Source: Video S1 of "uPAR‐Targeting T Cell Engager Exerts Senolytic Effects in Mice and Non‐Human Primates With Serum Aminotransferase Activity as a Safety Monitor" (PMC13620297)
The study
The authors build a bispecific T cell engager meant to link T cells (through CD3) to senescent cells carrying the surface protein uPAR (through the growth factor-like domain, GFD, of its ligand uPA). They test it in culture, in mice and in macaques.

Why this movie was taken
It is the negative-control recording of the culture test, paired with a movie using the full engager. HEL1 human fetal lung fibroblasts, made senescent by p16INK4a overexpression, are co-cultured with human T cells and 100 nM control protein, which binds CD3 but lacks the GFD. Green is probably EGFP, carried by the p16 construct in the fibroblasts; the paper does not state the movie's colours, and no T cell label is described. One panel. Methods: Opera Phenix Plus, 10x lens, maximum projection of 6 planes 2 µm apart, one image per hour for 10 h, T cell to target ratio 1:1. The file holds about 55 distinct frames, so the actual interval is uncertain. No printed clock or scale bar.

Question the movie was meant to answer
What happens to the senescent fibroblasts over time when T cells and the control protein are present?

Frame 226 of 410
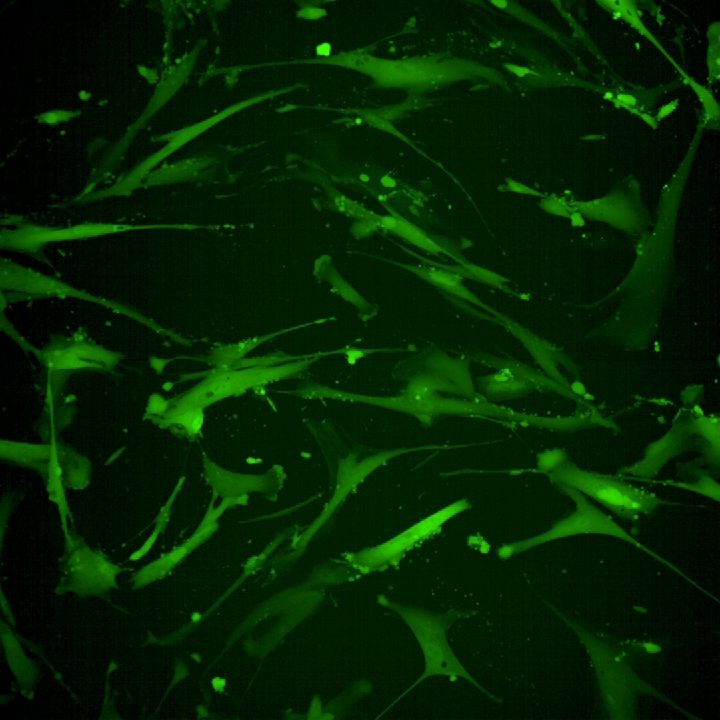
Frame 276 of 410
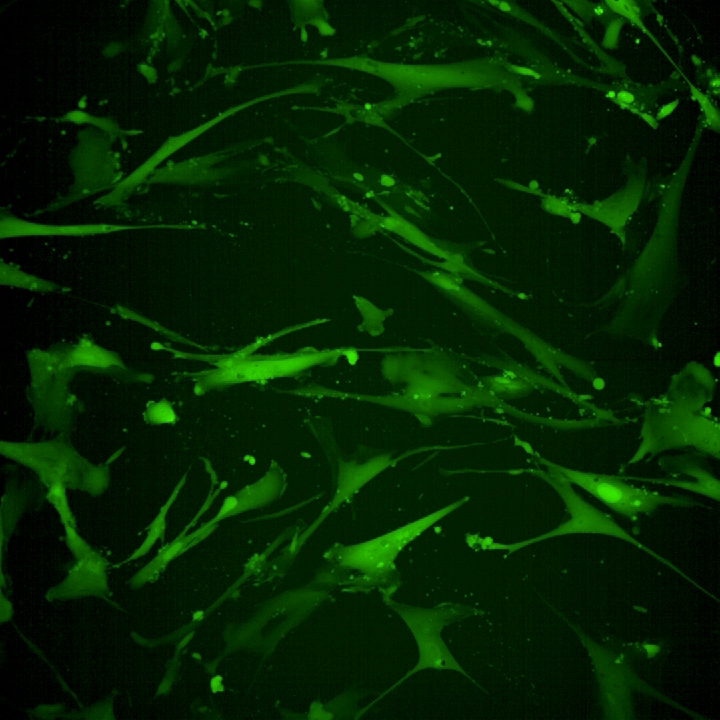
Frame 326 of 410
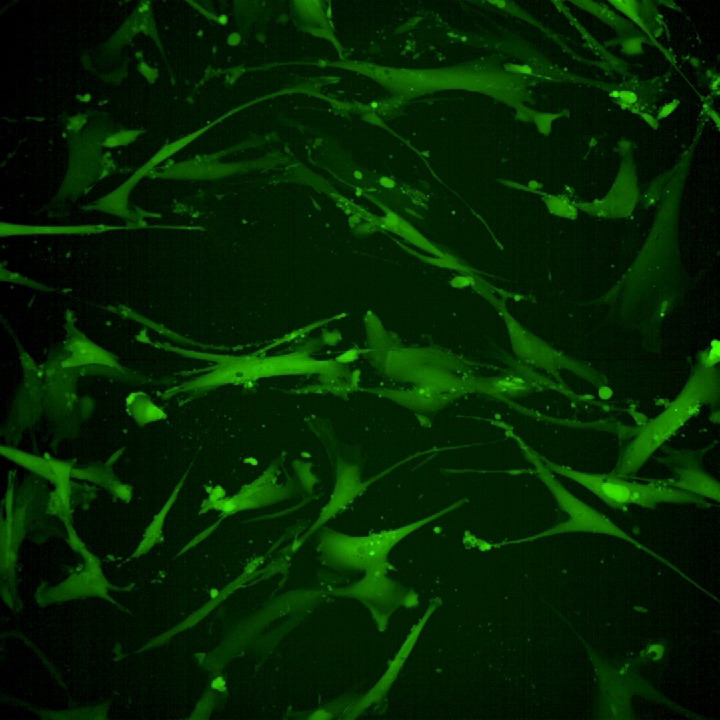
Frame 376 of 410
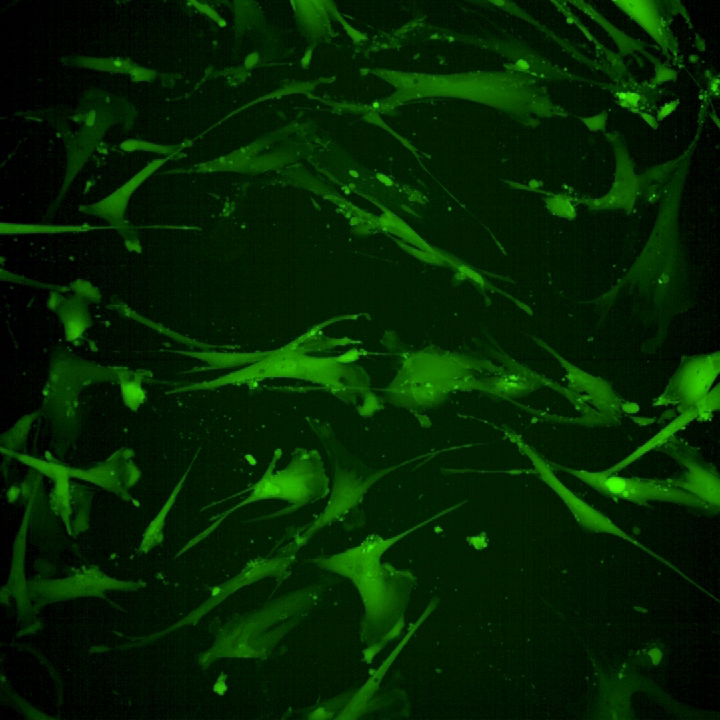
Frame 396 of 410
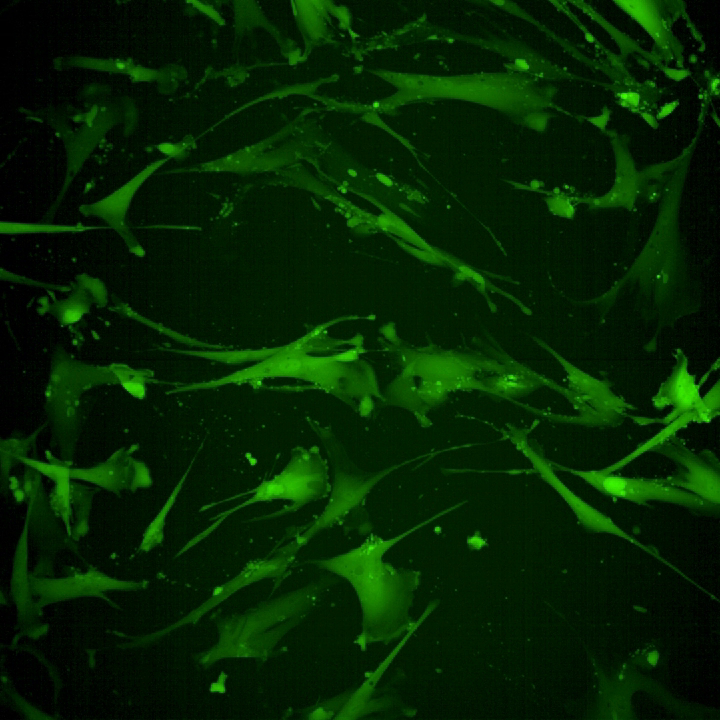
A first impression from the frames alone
Two fibroblasts meet and later behave as one cell: possible fusion. Seen: at 116-176 a dim crescent or fan cell lies apart from the band or spindle below it. The spindle tip reaches it by about 189-200 and the two stay joined through 244. From 254-276 the dim cell no longer has its own outline. At 287-320 one long cell carries the ruffled front, and strands that began as the dim cell's upper-left attachments run into the shared body. When the rear snaps at 326, front, strands and rear pull together as one unit, and one fan cell remains to 396. Inference: fusion, a dim cell hidden beneath the spindle, or two parts of one cell joined all along by a thin bridge. The notes treat the result as one spindle and do not say where the dim cell went.

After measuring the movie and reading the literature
Two fibroblasts meet and move as one outline
In one pair of senescent fibroblasts, a dim and a bright cell touch, lose their visible border and are pulled along as one outline, but the movie cannot show whether they fused or only stuck together and overlapped.

The tests that could show fusion come first, because they cannot be run. There is no nuclear label, no second colour and no separate planes. The one substitute, following how EGFP spreads, was run and does not decide. What follows concerns one event in one pair of cells.

Seen: the dim fibroblast crawls on its own early in the movie. It is largely covered by a bright neighbour at frames 20-80 and emerges intact by 90-120. The bright spindle's tip reaches it by 176, just after a missing image. Until 240 brightness drops sharply at the tip, from about 142 to 75. In the next image that step is gone. At 266-285 a thin neck with a bright knob joins the two; the neck thickens until 310. When the rear snaps at 326 everything recoils as one compact unit, which holds 82-89% of the summed signal at 240, so both cells are probably in it. The dim cell does not disappear: it most likely becomes the ruffled fan.

Untested: whether the membranes joined, and any role of senescence, T cells or the control protein.

Against fusion, the same spindle had already seemed to merge with the rounded cell and then parted: minimum junction signal 188 at 160, 957-1423 at 180-210, 27 at 230 (1 of 1 pair followed). Apparent continuity at this resolution can be undone. The final unit also keeps two bright lobes and an inner edge, though two nuclei in one cell could look the same.

For fusion, several measurements go against my reading. The step vanishes within one image. The neck widens. With fixed dividing lines the front's share of signal grows after contact, and fan patches at 270-280 are brighter than the dim cell was, while an untouched control cell is steady. In Video S2 one bright spindle beside a dimmer cell keeps its border for many images, so a lost border is not automatic. Thickness changes could explain the brightness shifts, because the cell is contracting.

I put adhesion with overlap at about 65% and fusion at about 22%. Drift and saturation do not explain the event. No similar event was seen in the one other movie, but not every contact was scored.

The paper uses the movies only for killing, and its supplement text mentions no fibroblast fusion; figure images were not available. Rare fusions have already been filmed in Ras-senescent human fibroblasts (PMC4562906). One ambiguous contact adds little.

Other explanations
1. True fusion, about 22%. For: step loss, widening neck, joint recoil, forward shift of signal. Against: the T2A construct should give free EGFP that evens out within minutes to tens of minutes (inference), yet the front of the fan returns to 34-50 above background by 310-320 and two lobes persist. Thickness also sets brightness, so neither side is proof. No nuclei, no z planes.

2. Two parts of one cell joined all along, about 6%. For: thin fibres run between the dim cell and the region below at 100-150; the image before contact is missing. Against: independent crawling at 60-160 and a sharp step at 230-240.

3. Engulfment, about 4%. For: the bright knob at 266-300. Against: the knob spreads into the neck; no inner cell is resolved.

4. Imaging artefact, about 3%. Against: stable registration, little saturation, steady control cell. For: missing images at key moments.

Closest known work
PMC4562906 (opened by passage), the nearest: time lapse of IMR90 human lung fibroblasts with GFP-Lamin A in Ras-induced senescence; of 23 multinucleation events most came from failed mitosis, with a small number of cell fusions. Same: senescent human fibroblasts, live imaging. Different: Ras not p16, nuclei labelled, no T cells. Left as new: only the p16 and T cell setting, and only if the event is fusion, which is not shown.

PMC9332840 (opened by passage): review of giant multinucleate cells and cell fusion in ageing and senescence.

Not opened, search abstracts only: PMC9632905 (senescent tumour cells engulf neighbours), PMC6695441 (engulfment by normal tissue cells), PMC5161303 (sticking and walking past as outcomes of cell collisions).

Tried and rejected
- My first claim, that the fan keeps the dim cell's signal and so gained none, was withdrawn: it depended on hand-drawn regions, and fixed split lines show a forward shift of signal.
- Connected-component totals were not useful, because neighbours touch the pair.
- The axis profile at 270-280 partly missed the thin neck and was replaced by cross-sections.
- One of the two intended control patches fell on background and was ignored.
- A dim/bright overlap in the middle of S1 gave no clear outcome.
- Searches for spontaneous fibroblast fusion and for syncytin in senescence gave nothing closer.

